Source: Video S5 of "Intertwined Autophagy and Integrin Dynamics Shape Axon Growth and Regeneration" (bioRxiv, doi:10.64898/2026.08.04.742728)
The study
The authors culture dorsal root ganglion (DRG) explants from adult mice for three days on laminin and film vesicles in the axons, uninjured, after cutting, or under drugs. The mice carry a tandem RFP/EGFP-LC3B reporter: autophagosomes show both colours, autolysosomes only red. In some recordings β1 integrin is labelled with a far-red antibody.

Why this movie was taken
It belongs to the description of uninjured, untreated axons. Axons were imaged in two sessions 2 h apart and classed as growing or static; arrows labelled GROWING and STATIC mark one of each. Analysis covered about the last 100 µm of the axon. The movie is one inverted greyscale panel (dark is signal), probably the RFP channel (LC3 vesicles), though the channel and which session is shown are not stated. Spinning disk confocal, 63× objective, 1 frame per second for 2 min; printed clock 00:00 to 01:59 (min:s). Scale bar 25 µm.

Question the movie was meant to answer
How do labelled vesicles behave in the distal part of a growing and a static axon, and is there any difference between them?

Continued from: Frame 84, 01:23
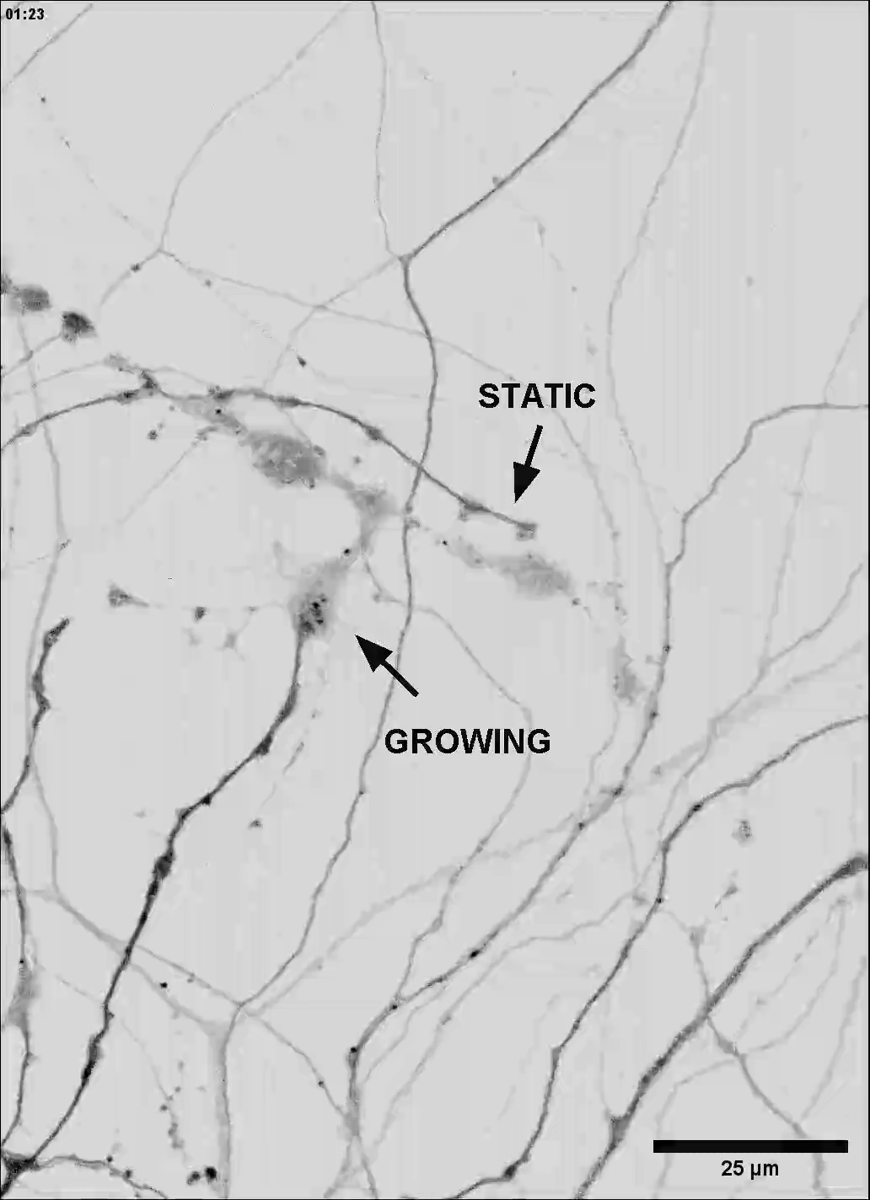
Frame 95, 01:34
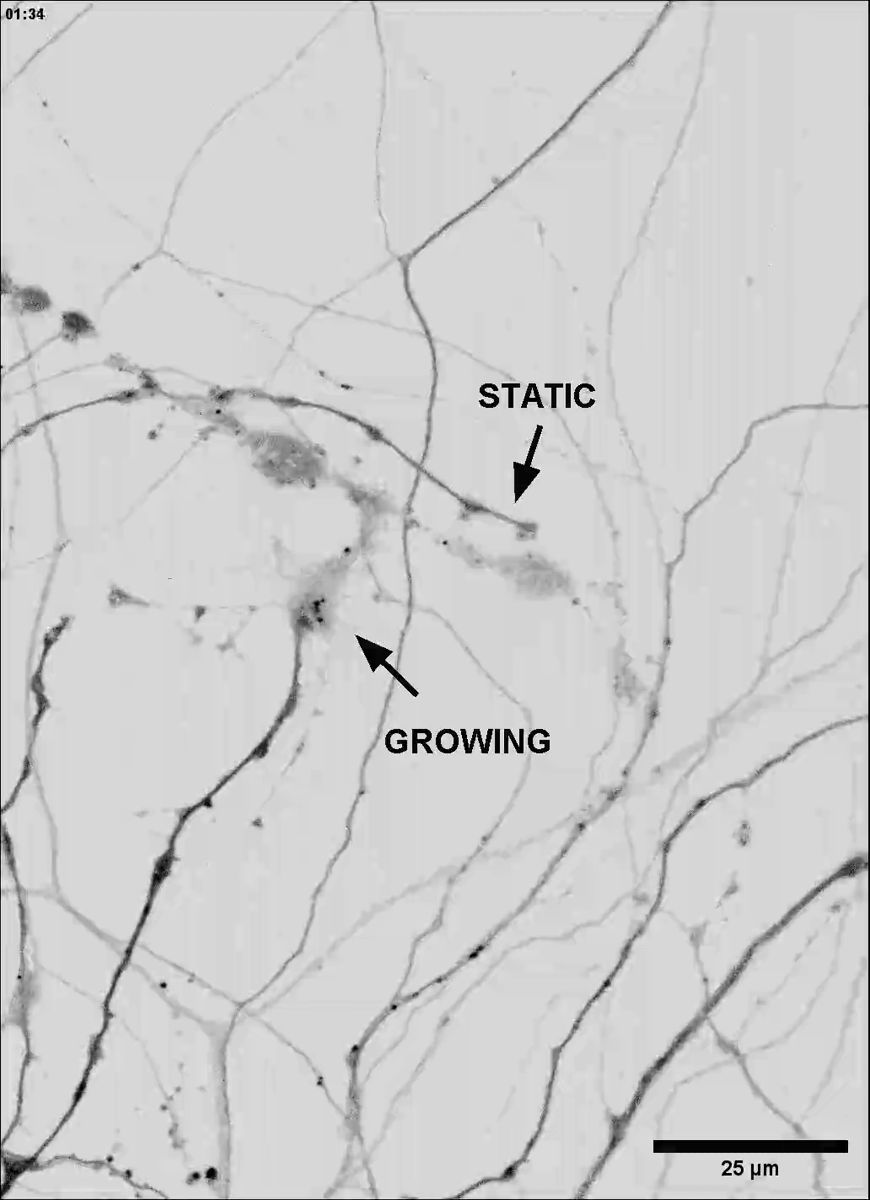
The growing axon moves LC3-positive cargo in both directions along its shaft. The dense body that left the most proximal swelling, now about 70 µm behind the neck, shifts about 3 µm farther from the tip in 11 s, near 0.25 µm per second, probably pulled by dynein. Ahead of it, the leading tipward body merges with the large stationary swelling about 40 µm behind the neck, and the trailing one reverses and follows it, about 2 µm tipward. Kinesin-driven cargo and the large swelling therefore meet, and the swelling may be where vesicles collect. Individual vesicles are unresolved, and some cytoplasm could move with them. The bend body and neck spots hold, so none of this cargo is seen leaving the tip itself.

The neighbouring neurite's pair splits: one vesicle stops while the other steps on, ending about 6–7 µm farther along and nearly 4 µm ahead of its partner. The two therefore engage their motors independently.

The static axon's knot, cluster and swellings remain in place. Shaft mobility differs clearly in this pair, but one axon each cannot establish a rule.

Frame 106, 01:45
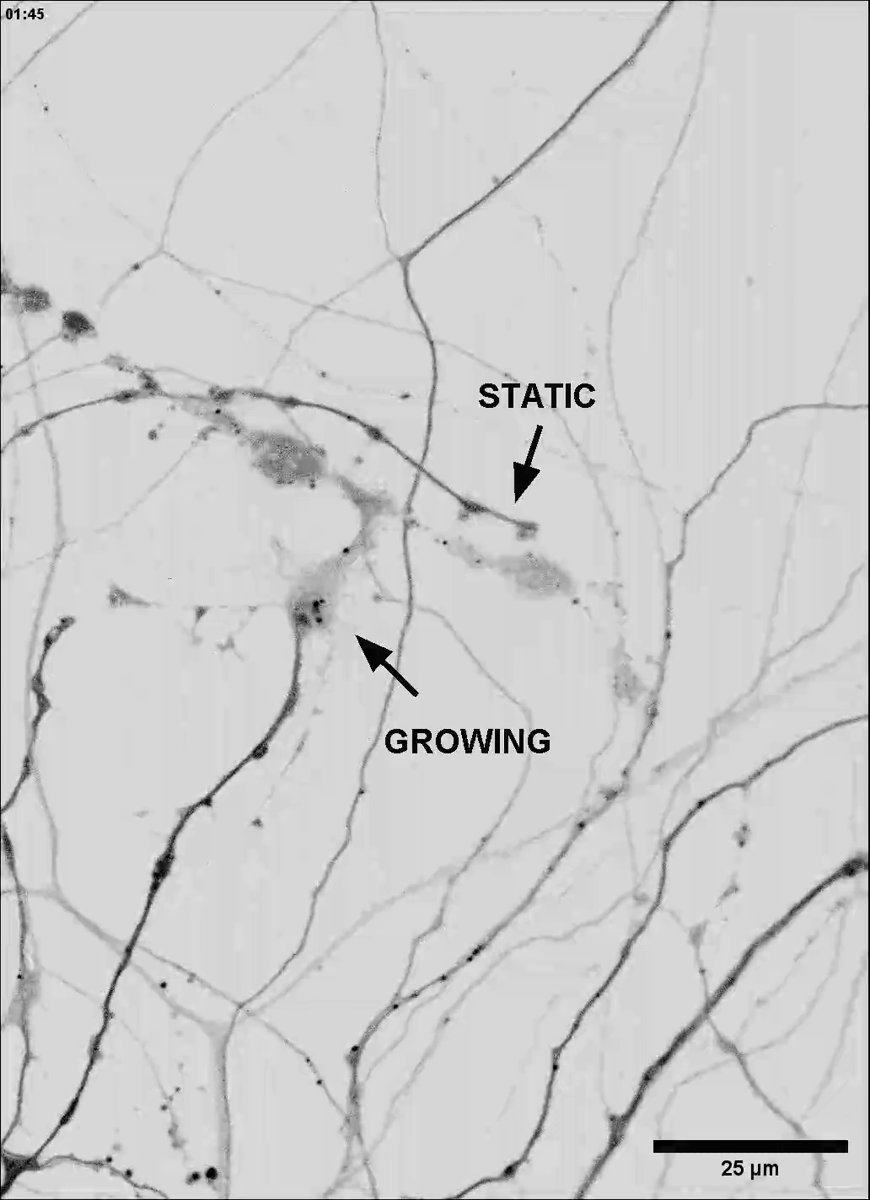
The growing axon keeps carrying LC3-positive bodies in opposite directions. The proximal body, now about 75 µm behind the neck, shifts another 3–4 µm toward the cell body, near 0.3 µm per second on average, so transport, probably by dynein, explains it better than a swelling that merely changes shape. That is slower than a typical free autophagosome run, as might be expected if several vesicles are pulled together through crowded cytoplasm. Meanwhile the trailing tipward body travels about 3 µm and reaches the large swelling, so the material that began some 10 µm behind that swelling has now gathered at it.

Nearer the cone, the bend body holds position and the neck spots shift by less than 1 µm, so material at the tip is still not seen leaving.

On the neighbouring neurite, the leading vesicle ends roughly 7–8 µm farther on, averaging about 0.7 µm per second. It pauses for the first few seconds and then runs faster than 1 µm per second, while its former partner stays where it stopped.

The static axon's knot, cluster and swellings do not move, so the shaft contrast persists in this single pair.

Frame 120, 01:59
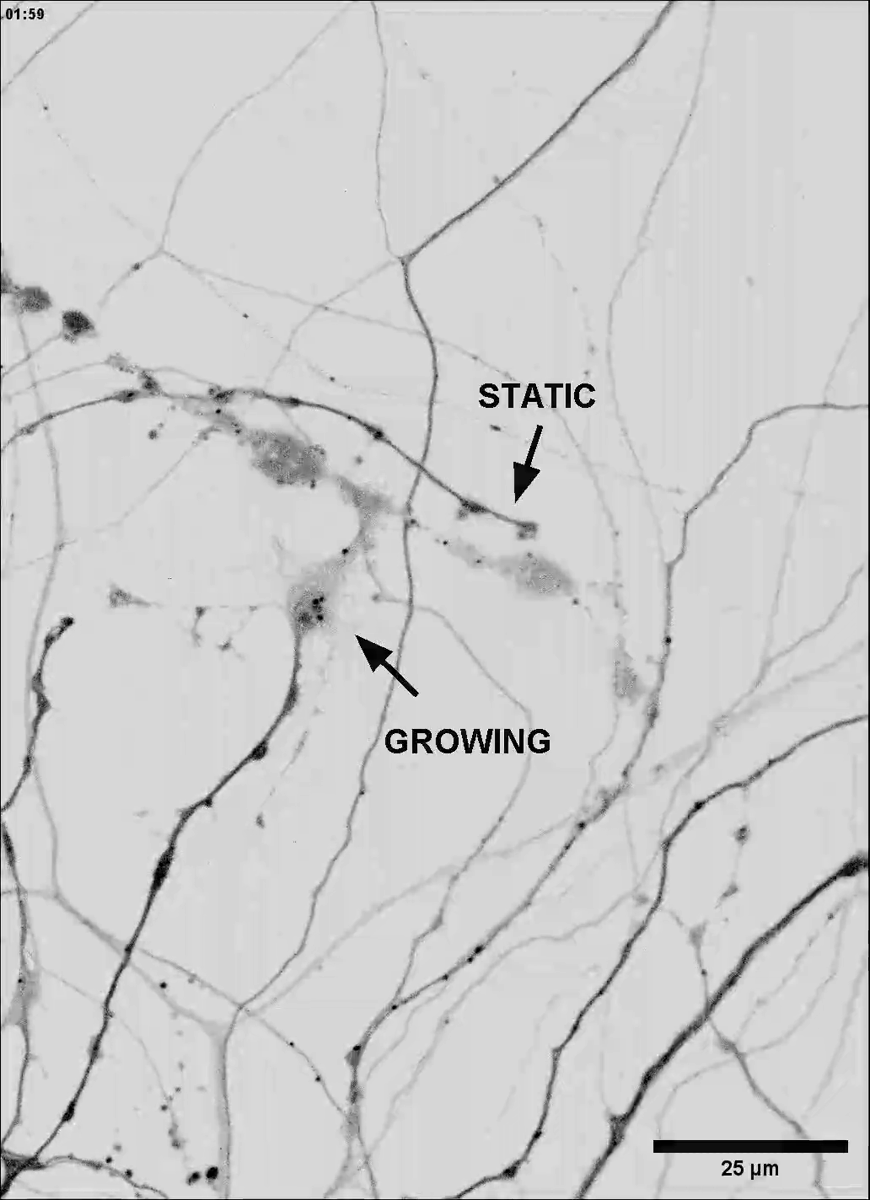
The growing axon's dense LC3-positive body has largely stalled about 75 µm behind the neck, shifting no more than about 1 µm in 14 s. Its retrograde drift was therefore a bout of movement rather than steady export, as expected if motors pull crowded cargo intermittently. The tipward bodies remain gathered at the large swelling. The neck spots shift by less than 1 µm, and the static axon's end knot, lumpy cluster and swellings stay put.

On the neighbouring neurite, the leading LC3 vesicle travels another 12 µm or so from the point where neurites meet, averaging near 0.9 µm per second. Its former partner creeps only about 1 µm, and a fainter punctum well behind both moves about 4–5 µm the same way. Sustained speed of this kind fits microtubule transport, by dynein or kinesin, since the cell body remains unlocated.

Across two minutes, neither labelled tip visibly exports a vesicle. The growing axon shifts cargo both ways along its shaft, and the static axon does not. The contrast is clear for this pair, but one axon each does not make a rule, and maturation cannot be judged without EGFP.

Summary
Adult sensory axons regrowing on laminin must clear and recycle components at tips far from the cell body. In other neurons, LC3-positive autophagosomes form distally and travel toward the soma (PMC12005423). Here the growing axon kept its spread cone throughout; its fading at 00:11 and 01:06 was focal, since the cone returned in place within seconds. Behind it, LC3 cargo moved both ways along the shaft. A small punctum more than 70 µm behind the neck moved over 6 µm away from the tip in the first 26 s or so. A dense body at the bend, about 30 µm behind the neck, crept 4 µm tipward by 00:40, then stopped. A second, about 50 µm behind the neck, moved 7–8 µm tipward in two parts and gathered at a large stationary swelling by about 01:45. The most proximal dense body left its swelling after 01:14, moved about 9 µm toward the cell body by 01:45, then stalled. LC3 spots at the neck drifted about 2–3.5 µm tipward. The static axon's knot, cluster and swellings stayed within about 0.5 µm for two minutes. Some clock digits are ambiguous.

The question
Yes for this pair, not as a rule. Within the distal 100 µm, the growing axon moves several LC3-positive bodies, some tipward and some retrograde, in slow bouts of about 0.1–0.4 µm per second (compare 00:08 with 00:38, 00:38 with 00:58, and 01:09 with 01:45). The static axon's distal cargo shows no run (00:00, 00:58, 01:59), although only about 70 µm of it is in view. Neither tip visibly exports a vesicle. A companion recording of the same field (Video S6), presumably the later session, shows the growing tip almost 90 µm farther on and the static tip in the same place, which supports the labels and averages about 0.7 µm per minute over 2 h. Focus shifts and smoother image detail after 01:07 could hide small vesicles. One axon of each kind cannot tie mobility to growth, and maturation cannot be judged without EGFP.

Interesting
1. On an unlabelled neighbouring neurite, a pair of LC3 vesicles alternates pauses and runs in one direction, splits at about 01:30, and its leader then runs near 1 µm per second. Around 00:08 to 00:18 a faint vesicle ran the opposite way on the same process. The movements are clear; which motor drives which direction is not. Two-colour kymographs with the cell body located, plus dynein inhibition, would test this.

2. In the growing axon, dense bodies leave paler swellings behind and others gather at one. Swellings may be places where autophagosomes collect, wait and depart in either direction. The displacements are sure, the nature of the bodies is not: grouped vesicles or denser cytoplasm would look alike. Co-imaging a cytosolic marker, EGFP and lysosomes at higher resolution would separate these.

3. The neck spots drift tipward at roughly 1–2 µm per minute, similar to the axon's average advance. They may be carried forward with the advancing neck, held there for maturation or local recycling, perhaps of integrins, which is speculative. The drift is fairly sure, its purpose unknown. Photoactivating LC3 there and following it for longer with EGFP and β1 integrin, with and without microtubule or actin drugs, would test it.

